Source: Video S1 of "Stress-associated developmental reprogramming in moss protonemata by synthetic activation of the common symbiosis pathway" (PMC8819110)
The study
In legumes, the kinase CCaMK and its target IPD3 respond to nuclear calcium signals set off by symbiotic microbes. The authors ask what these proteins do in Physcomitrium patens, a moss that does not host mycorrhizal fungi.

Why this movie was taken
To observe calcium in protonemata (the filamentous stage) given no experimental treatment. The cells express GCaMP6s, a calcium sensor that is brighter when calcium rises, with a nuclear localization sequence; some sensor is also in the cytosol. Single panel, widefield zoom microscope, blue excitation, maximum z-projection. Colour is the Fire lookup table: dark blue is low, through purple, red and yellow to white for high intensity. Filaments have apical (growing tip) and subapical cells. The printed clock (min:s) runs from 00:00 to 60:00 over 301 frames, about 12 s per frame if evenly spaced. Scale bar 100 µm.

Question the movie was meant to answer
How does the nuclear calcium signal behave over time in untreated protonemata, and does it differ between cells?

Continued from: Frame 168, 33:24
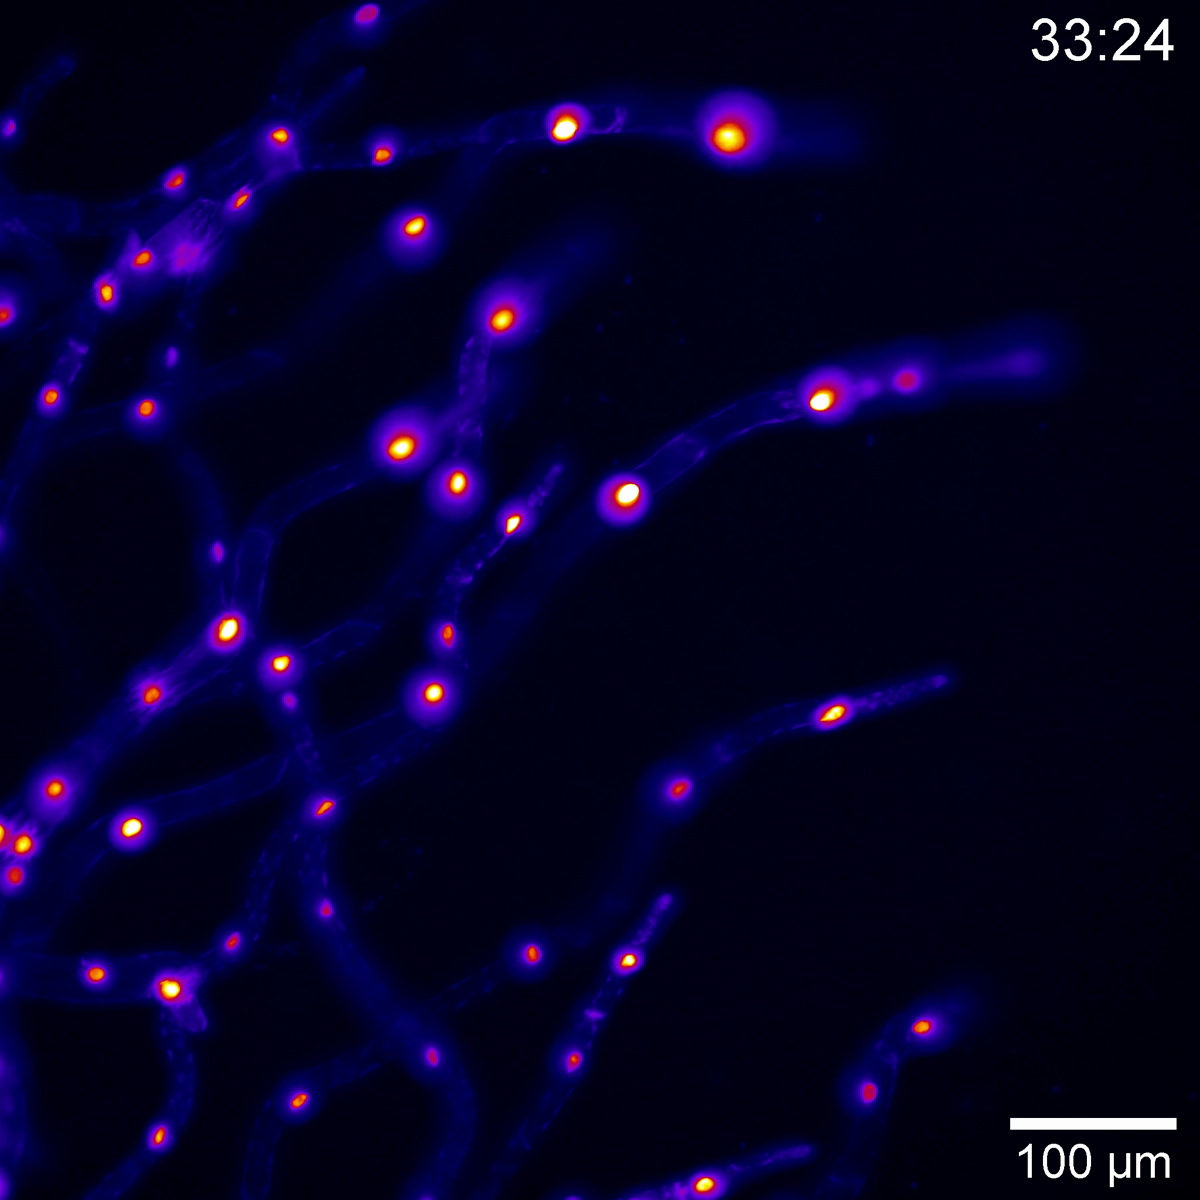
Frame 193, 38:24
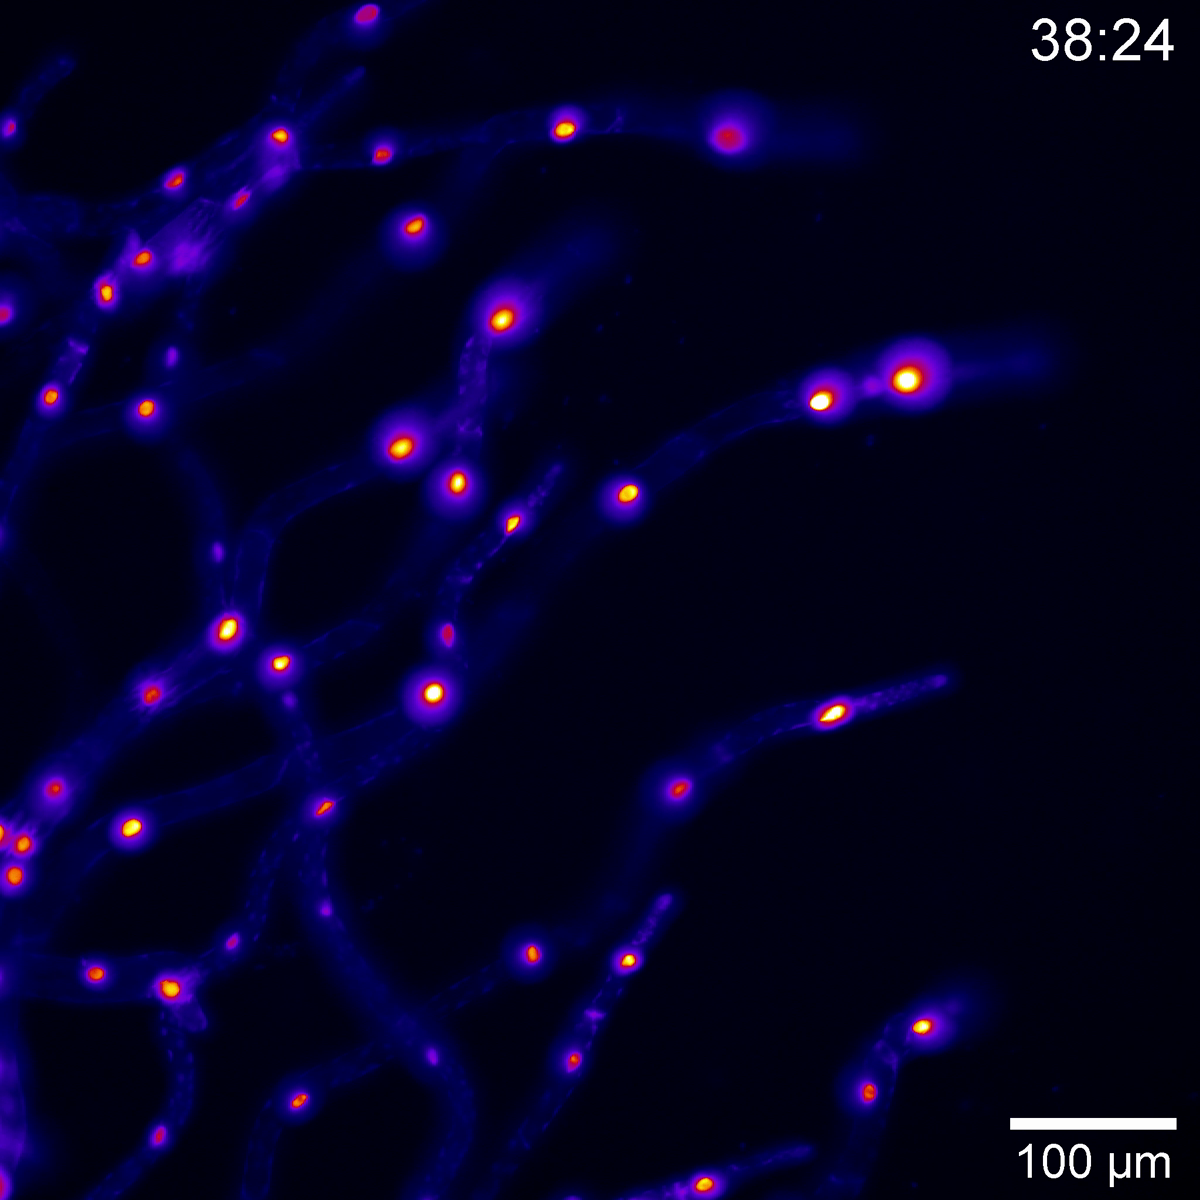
The second long filament completes its back-to-front activation: its apical nucleus, which barely answered repeated tip signals, climbs through 34:12, is near saturation by 35:00 and is still high at 38:24. The tip cytosol fades by about 35:00, so this nucleus does not need a sustained tip signal to stay active. Its earlier poor coupling was therefore a temporary state, as in the uppermost filament's apical nucleus. Activation of the cell behind may have sensitised it, though the concurrent tip signal could have supplied the trigger. Neither long upper tip fires again in the following minutes, although both had done so every three to five minutes. A sustained rise in the apical cell may suppress the tip's calcium cycle.

Recovery begins at the back here: the third nucleus dims visibly by 37:36 after some eight minutes high, and the subapical one weakens too. In the uppermost filament the order differs: the apical nucleus, activated last, declines smoothly from 33:24, while the subapical one dims only later. Each nucleus thus probably sets its own balance of release and removal; bleaching alone would not explain such unequal declines.

The apical nuclei of the lower edge and long mid-colony filaments brighten gradually by 38:24, so tips are not all recovering.

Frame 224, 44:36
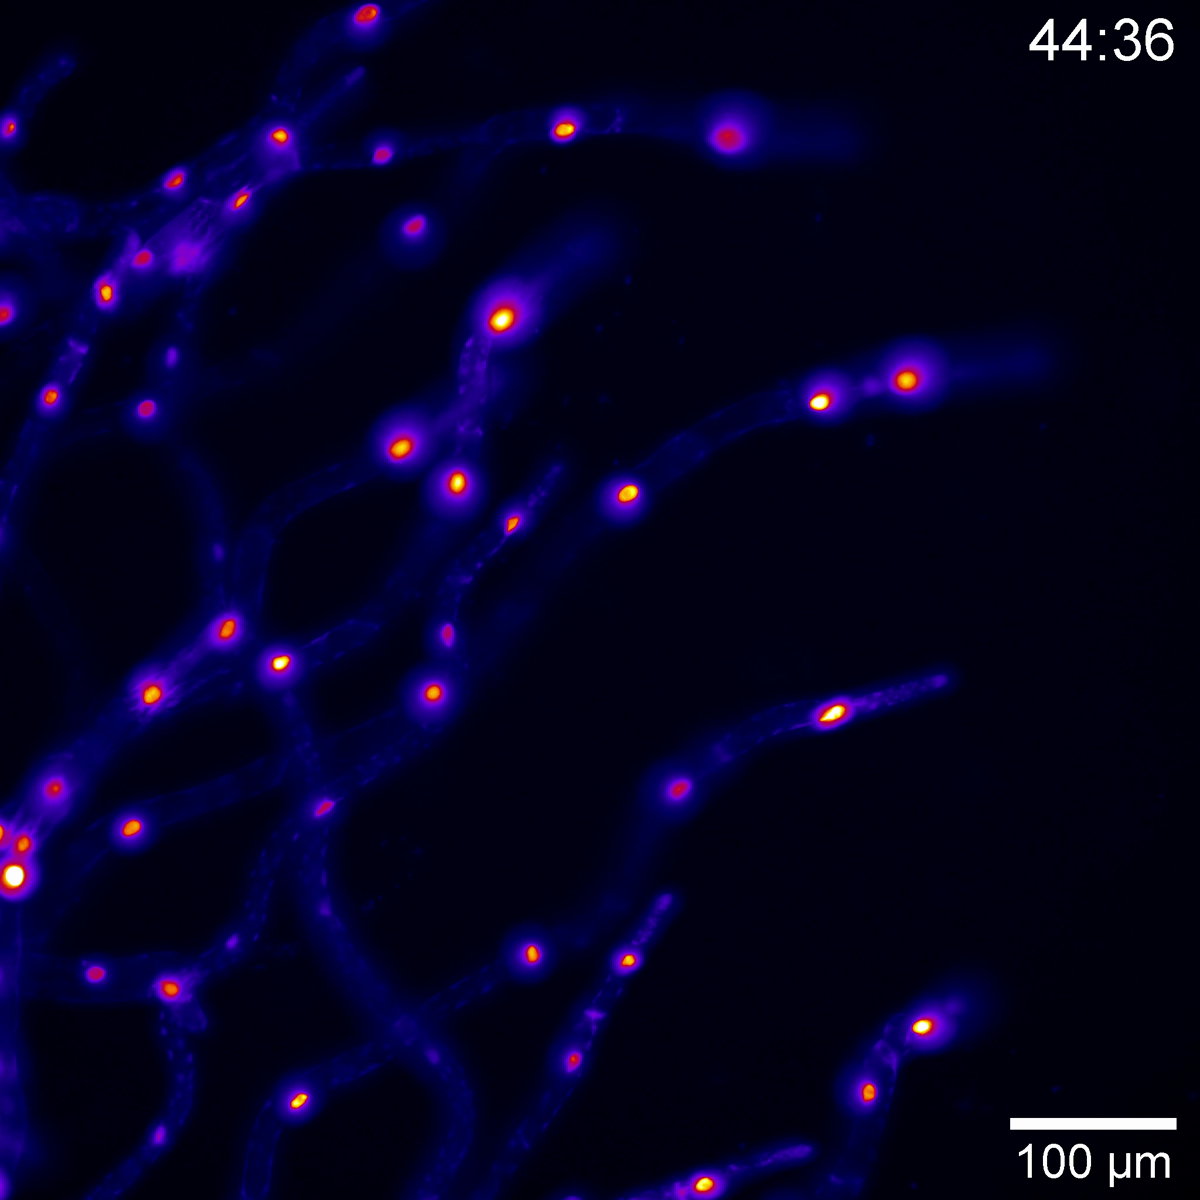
The growing tips have fallen quiet in the cytosol, while several apical nuclei stay high and new nuclear rises appear mainly in older cells. No brief tip transient occurs in the filaments followed. The apical nuclei of the lower edge and long mid-colony filaments are near their highest levels, and the relay's apical nucleus strengthens again. Cytosolic tip cycling and nuclear calcium are therefore separable. In the second long filament, the apical nucleus stays high through 40:24, then declines slowly and is still clearly raised at 44:36, ten minutes after it rose.

In the older part, one nucleus near the colony's inner edge rises to saturation by 40:24 and stays there. In a thick filament, the nucleus behind a branch point brightens between 40:24 and 41:36, with its cytosol, while its declining neighbour just ahead was active earlier. A slow backward signal is possible, but the minutes-long lag and a nearly steady nucleus further back also fit independent timers.

Near the streaky cell, cytosol brightens around 40:24 with little nuclear change, then again near 43:36, when an adjacent nucleus rises and stays raised as the cytosol clears. This suggests variable nuclear coupling occurs in older cells too. Bleaching may add to the widespread declines, but cannot produce these new rises.

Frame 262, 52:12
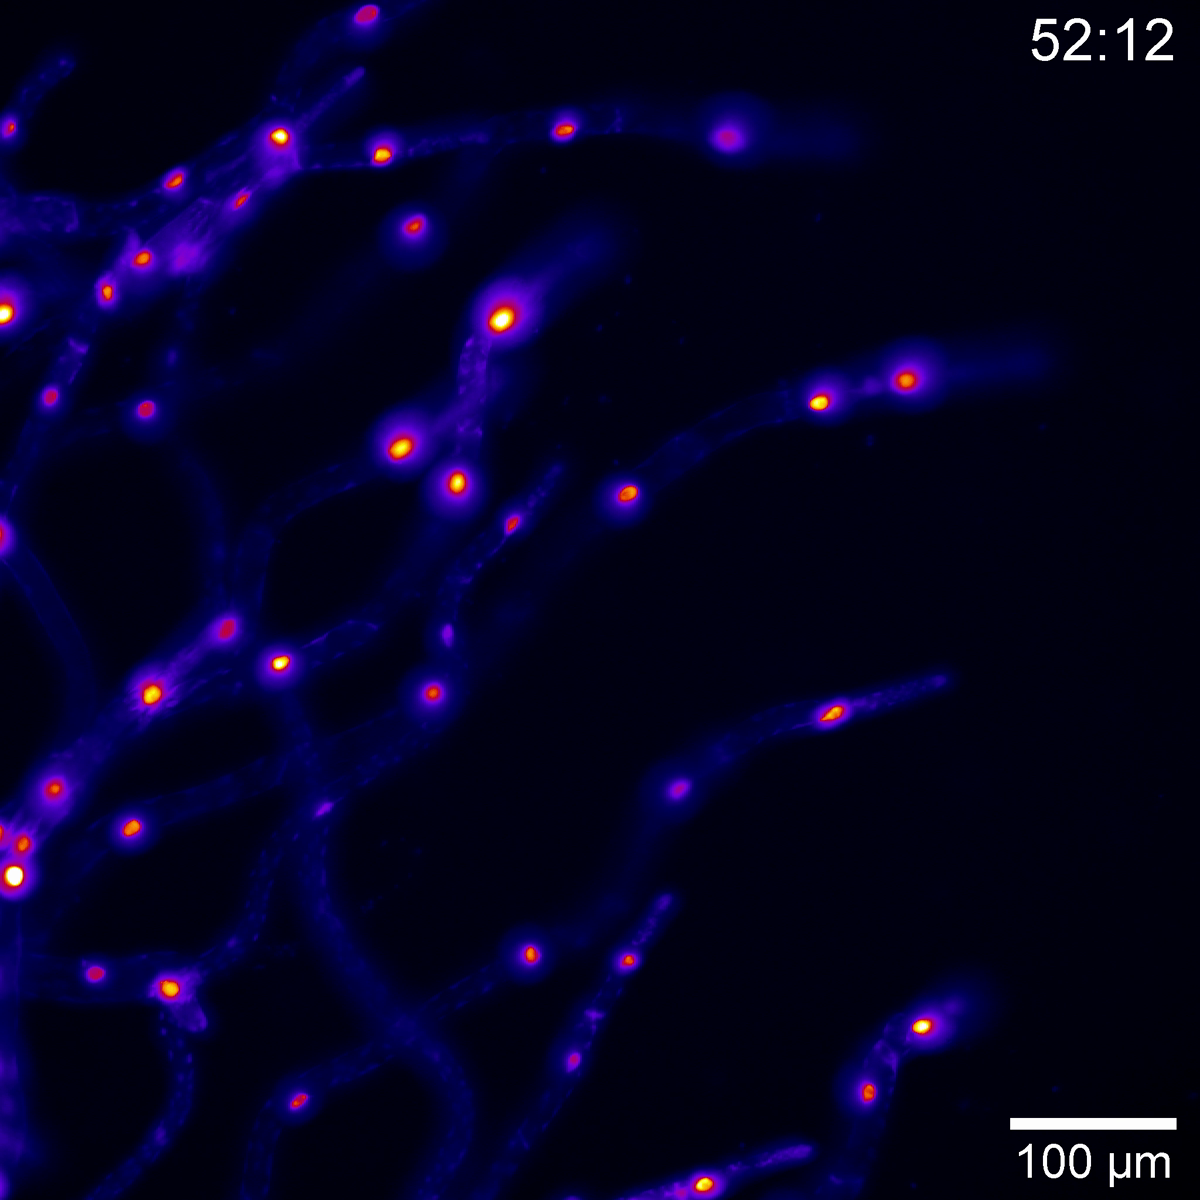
New rises still occur mainly in older cells, and some nuclei return to action after a long quiet period. In the older filament meeting the uppermost one from behind, a nucleus that had faded brightens strongly between about 46:00 and 50:00 and stays raised at 52:12. The uppermost filament's own third nucleus rises only modestly, from about 47:00 to 50:36, far below its earlier saturation, while its apical and subapical nuclei dim. This weak reactivation does not spread forward as the earlier one did; those cells may be refractory, or the signal too local. The relay's apical nucleus strengthens to a second plateau near 48:36, so apical cells are not uniformly silent.

In the older part, a nucleus beside the streaky cell rises modestly by 48:24. Two separate inner-edge nuclei brighten late, chiefly from 51:00, one near saturation by 52:12, suggesting independent timers. Others stay high for over ten minutes, so continued release or slow removal must sustain them.

None of the followed tips fires a brief cytosolic transient in this interval, even at twelve-second sampling. Their calcium cycling has stopped or become too weak to detect. Smooth dimming of many nuclei may be recovery, bleaching or both.

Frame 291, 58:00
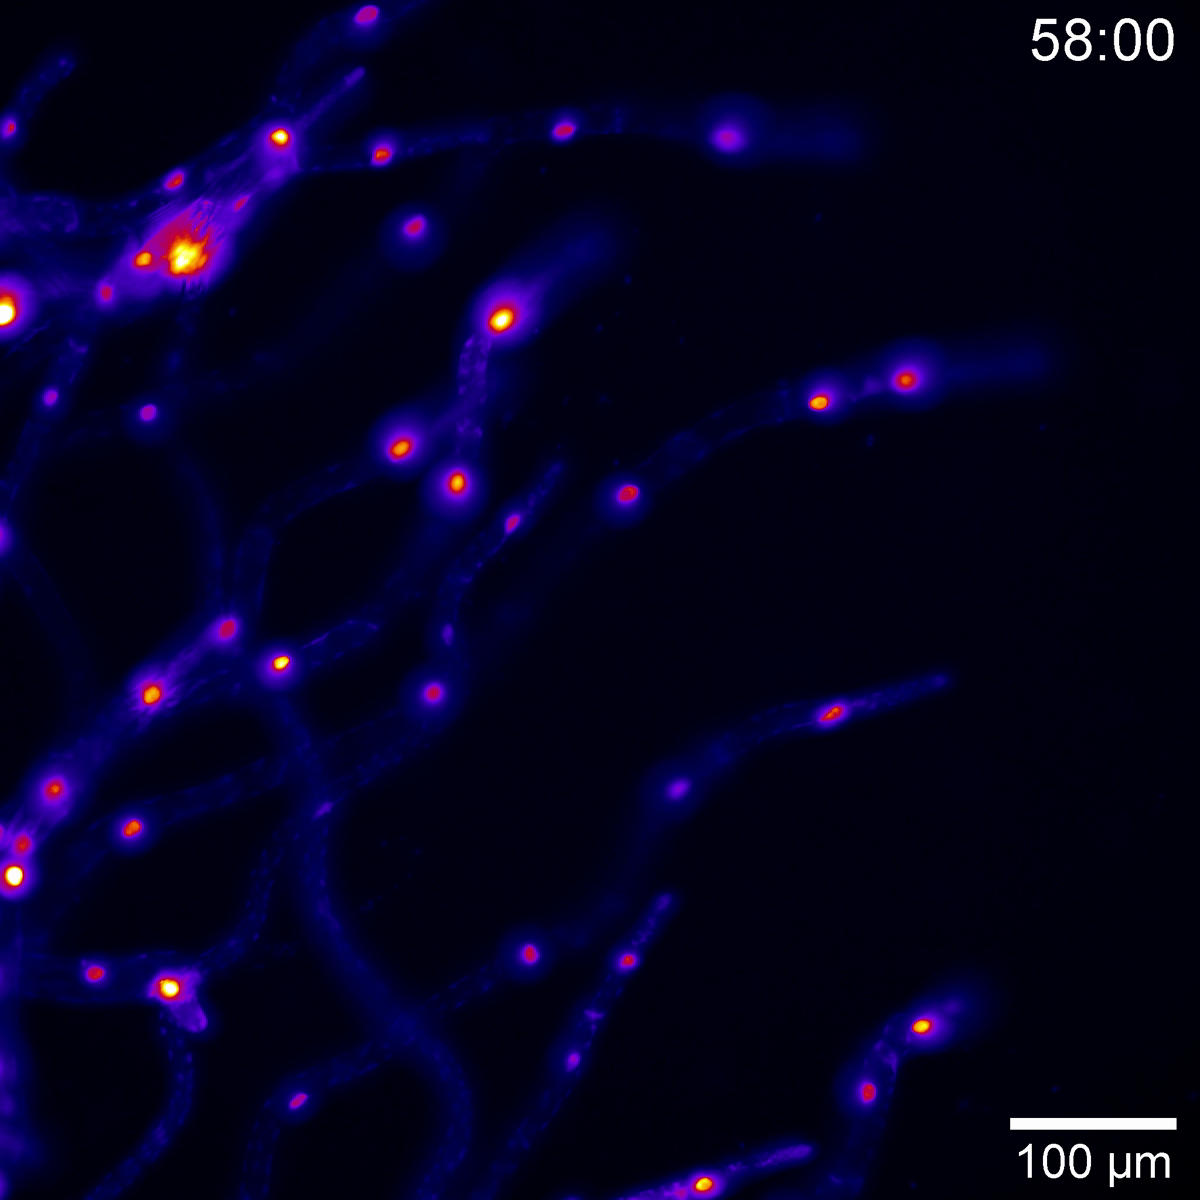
The older part of the colony produces a strong, local calcium rise while the growing tips stay quiet. The streaky cell changes little until about 55:12, brightens slightly by 56:00, then climbs steeply to near saturation at 58:00. Its signal forms an irregular centre with radiating streaks, suggesting perinuclear cytosol and cytoplasmic strands, although its own nucleus may lie within it. The acceleration fits calcium-triggered calcium release. Compact nuclei alongside barely respond or dim, so no spread is visible yet. Because this rise is far stronger than the cell's earlier ones, stress or damage is also possible.

Separately, the saturated inner-edge nucleus below the streaky cell strengthens to about 55:12 and eases by 58:00. The nucleus beside the side outgrowth also rises modestly, with slight brightening in the outgrowth and the nucleus behind, so this group probably reactivates together again. Most other nuclei dim smoothly, through recovery, bleaching or both.

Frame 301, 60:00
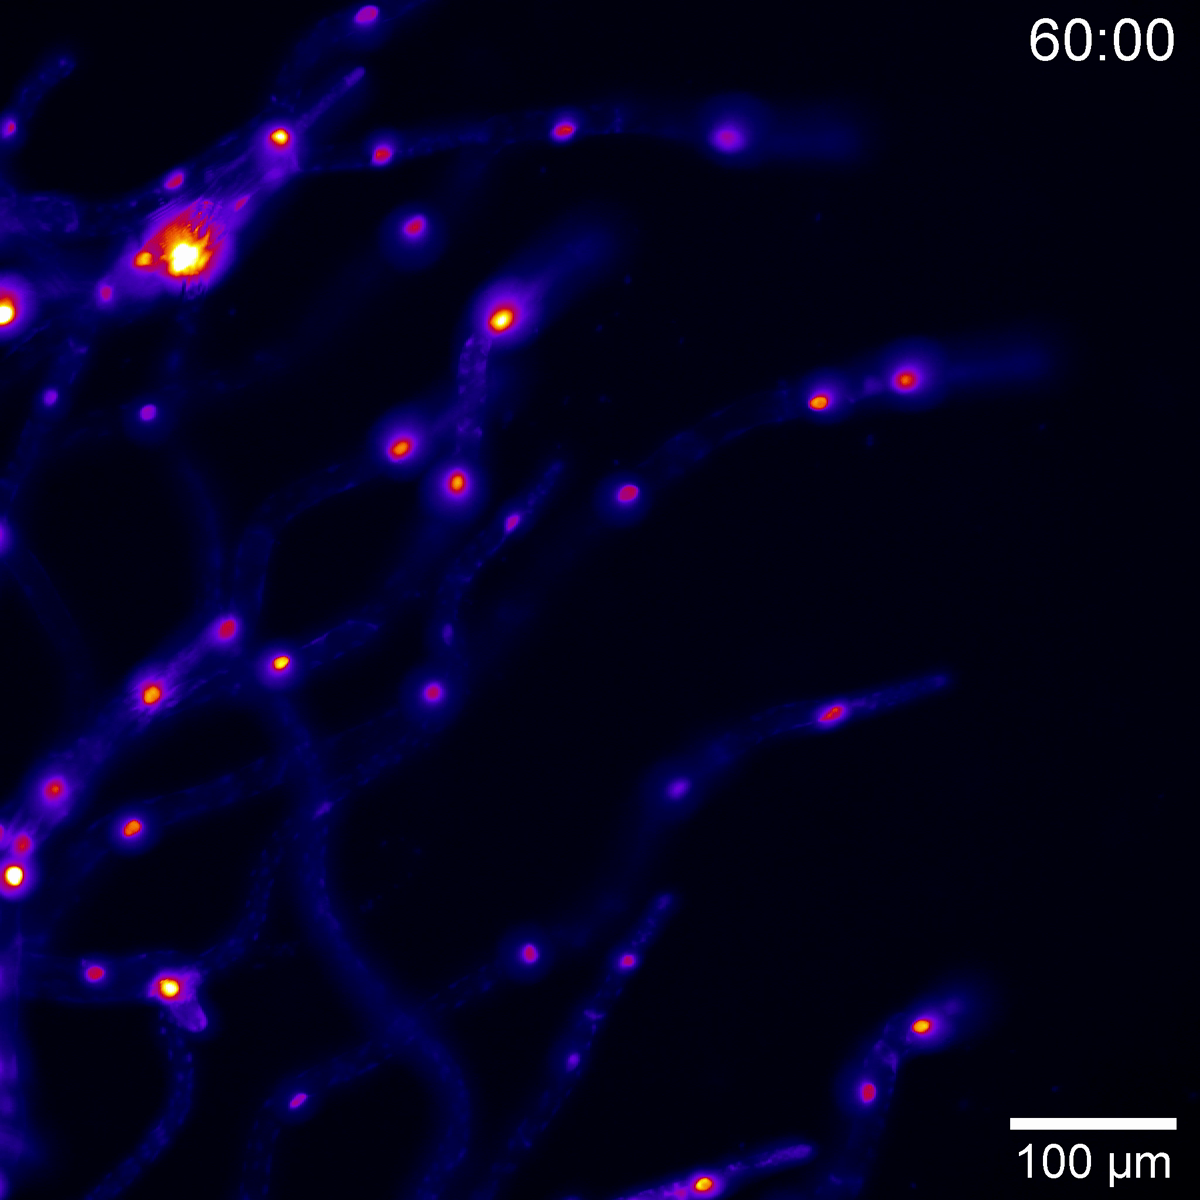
The streaky cell completes its calcium rise and then holds it, so release and removal are probably now close to balanced. Its irregular centre and radiating strands strengthen until about 59:00, then change little through 60:00. Saturation hides further change in the centre, but the unsaturated strands level off too. The compact nuclei around it, including the one right beside it, stay nearly steady. Two to three minutes without recruitment is longer than several relay steps seen earlier, so the signal appears confined: plasmodesmata may be closed, or the neighbours unresponsive. With no recovery visible by the end, stress or damage remains possible.

Elsewhere little changes; the nucleus beside the side outgrowth stays high and the tips stay quiet. Over the hour, untreated moss cells thus produced nuclear calcium rises without an added microbe, differing in timing, duration and coupling to the cytosol, and sometimes activating in sequence. Whether these were spontaneous or driven by the blue excitation cannot be settled here.

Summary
Moss protonemal cells raise and clear calcium in nucleus and cytosol with partly separate control, presumably through release channels and pumps. Most nuclei lose GCaMP6s signal smoothly in the first two minutes; several then hold steady for many minutes, so settling calcium fits better than bleaching alone. From about 02:30, individual nuclei rise at different times. Filament tips fire cytosolic transients of about a minute, in several filaments every three to five minutes. Between 14:24 and 17:12, activation passes backward through four cells of one filament, which suggests a relay through plasmodesmata. Strong, longer nuclear activation then moves slowly toward the tip in three filaments: the blurred one (21:36–26:36), the uppermost (24:00–32:00) and the second long one (from its fourth cell at 22:36 to its apical nucleus at 34:12). It recruits apical nuclei that had ignored tip signals. Tip transients stop by about 35:00. Later rises occur mainly in older cells, although some apical nuclei stay high. From 56:00, one older cell climbs to saturation by about 59:00 without recruiting its neighbours.

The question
Nuclear calcium in untreated protonemata is dynamic and differs between cells; the movie shows this clearly. Of 48 nuclei followed, none is near saturation at the start, about a quarter at 27:00 and three at 60:00. Some spike repeatedly: the second long filament's subapical nucleus peaks at 12:36, 14:36, 17:36 and 23:24, which bleaching cannot produce. Rises last from about one to well over ten minutes, with no common rhythm. Apical nuclei of the long upper filaments respond late, but the short mid-colony filament's tip nucleus leads, so cell position alone does not set timing. Absolute levels cannot be compared without a reference channel, and saturation hides peaks. Whether activity is spontaneous or driven by blue excitation remains open: elsewhere, blue excitation triggered calcium rises in dark-adapted moss at night, followed by slow waves between cells (PMC12944216).

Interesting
1. Activation runs backward in one filament in steps of 25 to about 95 seconds (14:24–17:12), but forward in others at roughly 20–45 µm per minute (21:36–34:12). Two processes may be involved: a fast relay and a slow priming signal. I am moderately confident in the first, less in the second, since ordered local timers could mimic it. Laser ablation of one cell, or callose-induced closure of plasmodesmata, should block true spread.

2. Coupling between cytosol and nucleus varies within one cell: the blurred filament's nucleus ignores a cytosolic rise at 21:00 but climbs after a weaker one at 24:48. Elsewhere the nucleus leads its cytosol (22:36, 28:24). The legume nuclear channel CASTOR is activated by low and inhibited by high calcium (PMC6697748); similar moss channels could pass through refractory states. I am confident of the variation, not the cause. Spectrally distinct ratiometric sensors in each compartment, with nuclear-envelope channel mutants, would test it.

3. Regular tip transients end close to when the apical nucleus enters its sustained rise: near 18:00 in the relay filament, 32:00 in the uppermost and 34:00 in the second, with only weaker rises later. Sustained calcium may arrest the tip's cycle and perhaps growth. I am fairly confident of the timing, unsure of the cause. Measuring tip extension alongside calcium would test it.

